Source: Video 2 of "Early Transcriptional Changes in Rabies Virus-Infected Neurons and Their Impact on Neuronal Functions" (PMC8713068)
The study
The authors infect neurons differentiated from human stem cells with rabies virus, either wild type (Tha) or a mutant with four amino acid changes in the matrix protein (Th4M), and study gene expression and spontaneous neuronal activity.

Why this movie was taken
It is probably one of a set of example calcium recordings, one each for non-infected, Tha-infected and Th4M-infected cultures. The file has no caption or label, so the condition is unsure; by file order it may be Tha. Neurons from induced pluripotent stem cell-derived progenitors were differentiated for 2 weeks; infected cultures were imaged 5 days after infection at MOI 3. Cells are loaded with the calcium dye Fluo-4 (greyscale, brighter when calcium rises). Single panel, 150 x 150 pixels cropped from a 1360 x 1024 field, 10X air objective, 37°C. Recorded at 1.72 Hz (about 0.58 s per frame) for about 4.5 min. No scale bar or clock.

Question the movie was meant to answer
Do individual cell bodies change in Fluo-4 brightness without stimulation, which ones, and how often?

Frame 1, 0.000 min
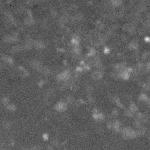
The culture is a crowded layer of young human neurons, two weeks into differentiation from stem cell-derived progenitors, probably with some progenitors remaining. Neurons normally hold resting cytosolic calcium near 100 nM by pumping it out of the cell and into the ER. When a neuron fires, voltage-gated channels (and glutamate receptors, where synapses exist) let calcium in; Fluo-4 in the soma brightens within a frame or so, then fades over seconds as pumps clear the load. Immature neurons and progenitors can also produce slower waves by releasing calcium from stores. With no stimulus given, any transient here would be the cells' own activity. The study asks whether rabies virus, which usually spares neurons from early death, alters that activity; this culture may be Tha-infected, but nothing in the frame identifies the condition.

At this moment most cells appear to be at low calcium: broad, dim somata, some in clusters, barely rise above the haze of out-of-focus cells and neurites. A few small, compact spots are much brighter. They could be cells caught mid-transient, but their small, round form also fits shrunken, dying cells with sustained high calcium or trapped dye. One frame cannot separate these; a transient should fade, while a damaged cell should stay bright.

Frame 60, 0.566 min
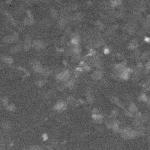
Several neurons are already firing calcium transients on their own, each on its own schedule. The soma below the broad central cell clears an earlier load in the first few seconds, reloads from about 0.17 min with peaks near 0.26 and 0.36 min, sinks back to its floor by 0.50 min and rises again. A cell in the lower-right cluster sits at baseline, jumps at 0.21 min within about a second, decays, and repeats at 0.35 min. An abrupt rise with a decay of seconds is what a spike or short burst opening voltage-gated channels would produce, with pumps then clearing the load; rapid store release would look alike.

The faint patch beside the broad central cell is a third active soma, with peaks near 0.28, 0.39 and 0.54 min, so it is pulsing and not making one slow progenitor-type wave. A slender cell at the upper edge of the cluster fires about four times. The small cell to the left only dims, perhaps the tail of an earlier event. These cells do not rise together, which argues against a network burst. Most other somata stay near baseline. The compact bright cells show no transient, which favours sustained high calcium or trapped dye in damaged cells, though steady brightness alone cannot tell these apart.

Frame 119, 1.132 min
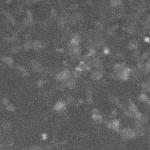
The lower-right cluster cell fires faster than it can clear its calcium, so its load climbs in steps. Transients peak near 0.64, 0.80, 1.01 and 1.08 min, and from about 0.94 min each new rise starts before the last has decayed, which keeps the soma raised to the end of the interval. The plateau is therefore a summed train of transients, probably bursts of spikes with entry outpacing the pumps; a single long store-release wave would not carry separate peaks.

The soma below the broad central cell keeps its own timing, with peaks near 0.62, 0.75 and 0.93 min and a new rise at the end, and the patch beside the central cell fires near 0.79 and 0.95 min. The slender cell above the cluster pauses, then resumes with three transients from about 0.85 min. A quieter cell at the cluster's far rim loads from 1.03 min over about 6 s, slower than the others, which could be a burst of small inputs or store release. Neighbours do not follow one another, so a focus shift is unlikely and there is still no network-wide event. The compact bright cells show no transient.

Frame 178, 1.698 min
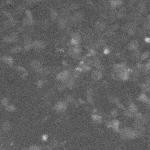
Two active neurons reach their largest loads and then stop firing long enough to clear them. The lower-right cluster cell peaks near 1.23 and 1.30 min, then decays smoothly with a time constant of about 4 s and lies at its floor by 1.55 min. The soma below the broad central cell builds through peaks near 1.14, 1.28 and 1.44 min to its highest level, and falls at the same pace to its floor by about 1.67 min. A smooth exponential return is what pumps and exchangers do once entry ceases. Dye leaking from a failing membrane is unlikely, because both cells had loaded and cleared repeatedly before.

The cluster cell fires again at 1.67 min, so it retains its dye and its excitability. The patch beside the central cell rests for some 15 s and fires near 1.60 min. The slender cell above the cluster produces about four transients, and the rim cell unloads by 1.30 min before two smaller rises. The pauses overlap partly but start and end at different times, so they look cell-autonomous and not like shared inhibition. The compact bright cells show no transient.

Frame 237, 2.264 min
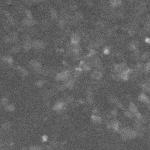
A large oval soma to the left of the broad central cell fires its first clear transient after two minutes at baseline. Its Fluo-4 signal rises at 2.04 min, fills the cell body within about 2 s and decays over the next 10 s, with a time constant near 8 s. A smaller active cell overlaps its lower edge. That neighbour has been making transients from the start, and most of them do not raise the oval soma, so these are probably two neurons with separate activity.

The soma below the broad central cell runs through transients peaking near 1.76, 1.88, 2.00 and 2.08 min and starts another at 2.25 min; these are discrete pulses with decays between them. The lower-right cluster cell fires near 1.73 and 1.84 min, then goes silent at its floor from about 2.0 min to the end. The rim cell of that cluster shifts to a raised level carrying small ripples, as if firing too often to unload. Activity thus rises in one cell while it stops in another, which favours local excitability over network drive. The compact bright cells show no transients.

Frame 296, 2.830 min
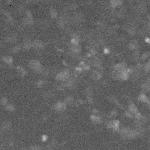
The oval soma to the left of the central cell has become a recurrent firer. It makes transients at about 2.46 and 2.76 min, each rising within 1-2 s and fading over roughly 10 s, so its earlier event was the start of a slow, repeating activity. A small cell beside the soma below the broad central cell fires once, at 2.67 min: its signal steps up in about a second and takes some 10-15 s to clear. It had been silent throughout, so some apparently inactive neurons can spike but do so rarely.

The lower-right cluster cell ends its silence at 2.32 min and fires again near 2.42, 2.67 and 2.81 min, which accounts for its bright state at the end. The soma below the central cell pulses near 2.27, 2.41, 2.51 and 2.67 min, then clears to near its floor. The patch beside the central cell gives about five transients. With this many active cells some rises coincide, but no rise spreads across the somata. The compact bright cells show no fast transients, though one drifts slowly up and down, which fits a cell with poor calcium control.

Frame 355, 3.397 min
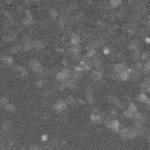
Calcium cycling in the lower-right cluster cell is clear: it fires near 2.91 min, clears to its floor by about 3.0 min, rests until 3.13 min, and fires again near 3.21 and 3.39 min. The cell body stays in place, and its neighbours follow their own timing. Short bursts of firing, each cleared by pumps in a few seconds, would produce this; pulses of store release remain possible.

The soma below the broad central cell pulses about five times between 2.86 and 3.23 min, at intervals of roughly 4-8 s, then drops to its floor for the last several seconds. The oval soma to the left fires once, at 3.10 min. Its overlapping neighbour brightens with it this time, which could be one synaptic drive or chance, since most of that neighbour's events occur alone. The patch beside the central cell makes its strongest recent transient near 3.23 min. The rim cell of the cluster unloads gradually from about 3.15 min. At least six cells are therefore active within this half minute, asynchronously, while the broad central cell and many dimmer somata stay near baseline. The compact bright cells show no transient.

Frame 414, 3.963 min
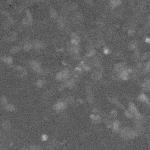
The soma below the broad central cell settles into an almost metronomic rhythm, with seven calcium peaks between 3.43 and 3.91 min spaced 4.6-5.2 s apart. Each pulse begins before the last has cleared, so the soma stays above its earlier floor with a ripple on top. Even spacing points to a pacemaker-like depolarisation or a store oscillator inside the cell, since random synaptic input would give uneven gaps. Its earlier firing was less regular, so this is a change in firing pattern.

The lower-right cluster cell also keeps firing, near 3.52, 3.63 and 3.77 min, about 7-8 s apart, and ends close to its floor. The oval soma left of the central cell makes another single transient at 3.84 min and is still clearing it at the end. The patch beside the central cell fires near 3.61, 3.82 and 3.94 min, and the cluster's rim cell near 3.69 and 3.94 min. These rhythms differ in period and do not lock to one another, so each cell appears to set its own pace. The compact bright cells show no transient.

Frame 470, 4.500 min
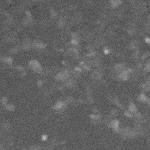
The oval soma to the left of the broad central cell takes up calcium again in its largest transient yet. It rests near baseline for about half a minute, jumps at 4.46 min within one or two frames, and has only begun to fall when the recording stops. Its overlapping neighbour fires several times during that rest. The speed fits a spike or short burst opening voltage-gated calcium channels; the larger size could mean more spikes in the burst. Fast store release would look similar.

A faint cell above it also loads, but as a ramp that begins near 4.32 min and is still climbing at the end, so it started earlier and probably by a different, slower route. A triangular cell in the lower-right cluster makes its first sharp rise at about 4.45 min. The cluster cell fires near 4.02 and 4.14 min and rises again at 4.40-4.47 min; the patch beside the central cell and the slender cell above the cluster also fire in the last few seconds. The bunching is no greater than chance allows for cells this active, and the broad central cell stays flat. The soma below it remains raised. The isolated compact cells have made no fast transients; they stay bright but have dimmed, consistent with dye bleaching or leaking from damaged cells.

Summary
Neurons hold resting cytosolic calcium low. Firing or store release raises it, Fluo-4 brightens, and pumps then clear the load. About ten cells here make spontaneous transients over 4.5 min, while the rest, including the broad central cell, stay near baseline. Rises take about 1-2 s and clear over seconds, with a time constant near 4 s in the lower-right cluster cell and the soma below the broad central cell, and 6-8 s in the oval soma to the left. When transients come faster than they clear, they add up to plateaus: the cluster cell peaks near 1.23 min and the soma below the central cell near 1.44 min, and both then unload to their floors. The cluster cell is silent from about 2.0 to 2.32 min, then fires to the end. The soma below the central cell pulses almost metronomically, every 4.6-5.2 s, from 3.43 to 3.91 min. The oval soma is quiet for two minutes and then fires six times. The cells keep separate timing, so nothing shows a network burst.

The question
Yes, individual cell bodies brighten without stimulation. The cluster cell and the soma below the central cell each make roughly 20-30 transients (about 5-6 per min). The patch beside the central cell, a slender cell above the cluster and a small cell overlapping the oval soma each make about 17-25. The oval soma fires at 2.04, 2.46, 2.76, 3.10, 3.84 and 4.46 min. One small cell fires once, at 2.67 min. Coincident rises are no more common than chance. Counts are approximate where transients merge. The two companion recordings also contain several repeatedly active cells. With one crop each and no labels, no effect of infection can be read from this movie.

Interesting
1. The soma below the central cell switches from irregular pulses to an even 5 s rhythm. It could be an intrinsic pacemaker or a store oscillator. The rhythm is sure, its source is not. In differentiating human midbrain stem cells, removing external calcium or emptying stores with thapsigargin both reduced spontaneous transients (PMC5671755). Tetrodotoxin, an L-type channel blocker and thapsigargin, applied separately, would test the source here.

2. On average, a thin process brightens along with the cluster cell, and another with the small cell overlapping the oval soma, the latter running toward the broad central cell. Calcium entering neurites along with the soma would fit neurons firing spikes and not progenitors. Confidence is moderate. Faster imaging of the process, with MAP2 and SOX2 staining afterwards, would help.

3. The compact bright cells and the small bright spots above the central cell all dim, by about 17-40% and 40-50%, with no fast transients, while some dim somata hold their signal. Dying cells losing dye, or bleaching, could explain this; focus change may contribute. The dimming is sure, its cause is not. Propidium iodide with ratiometric Fura-2 would help.

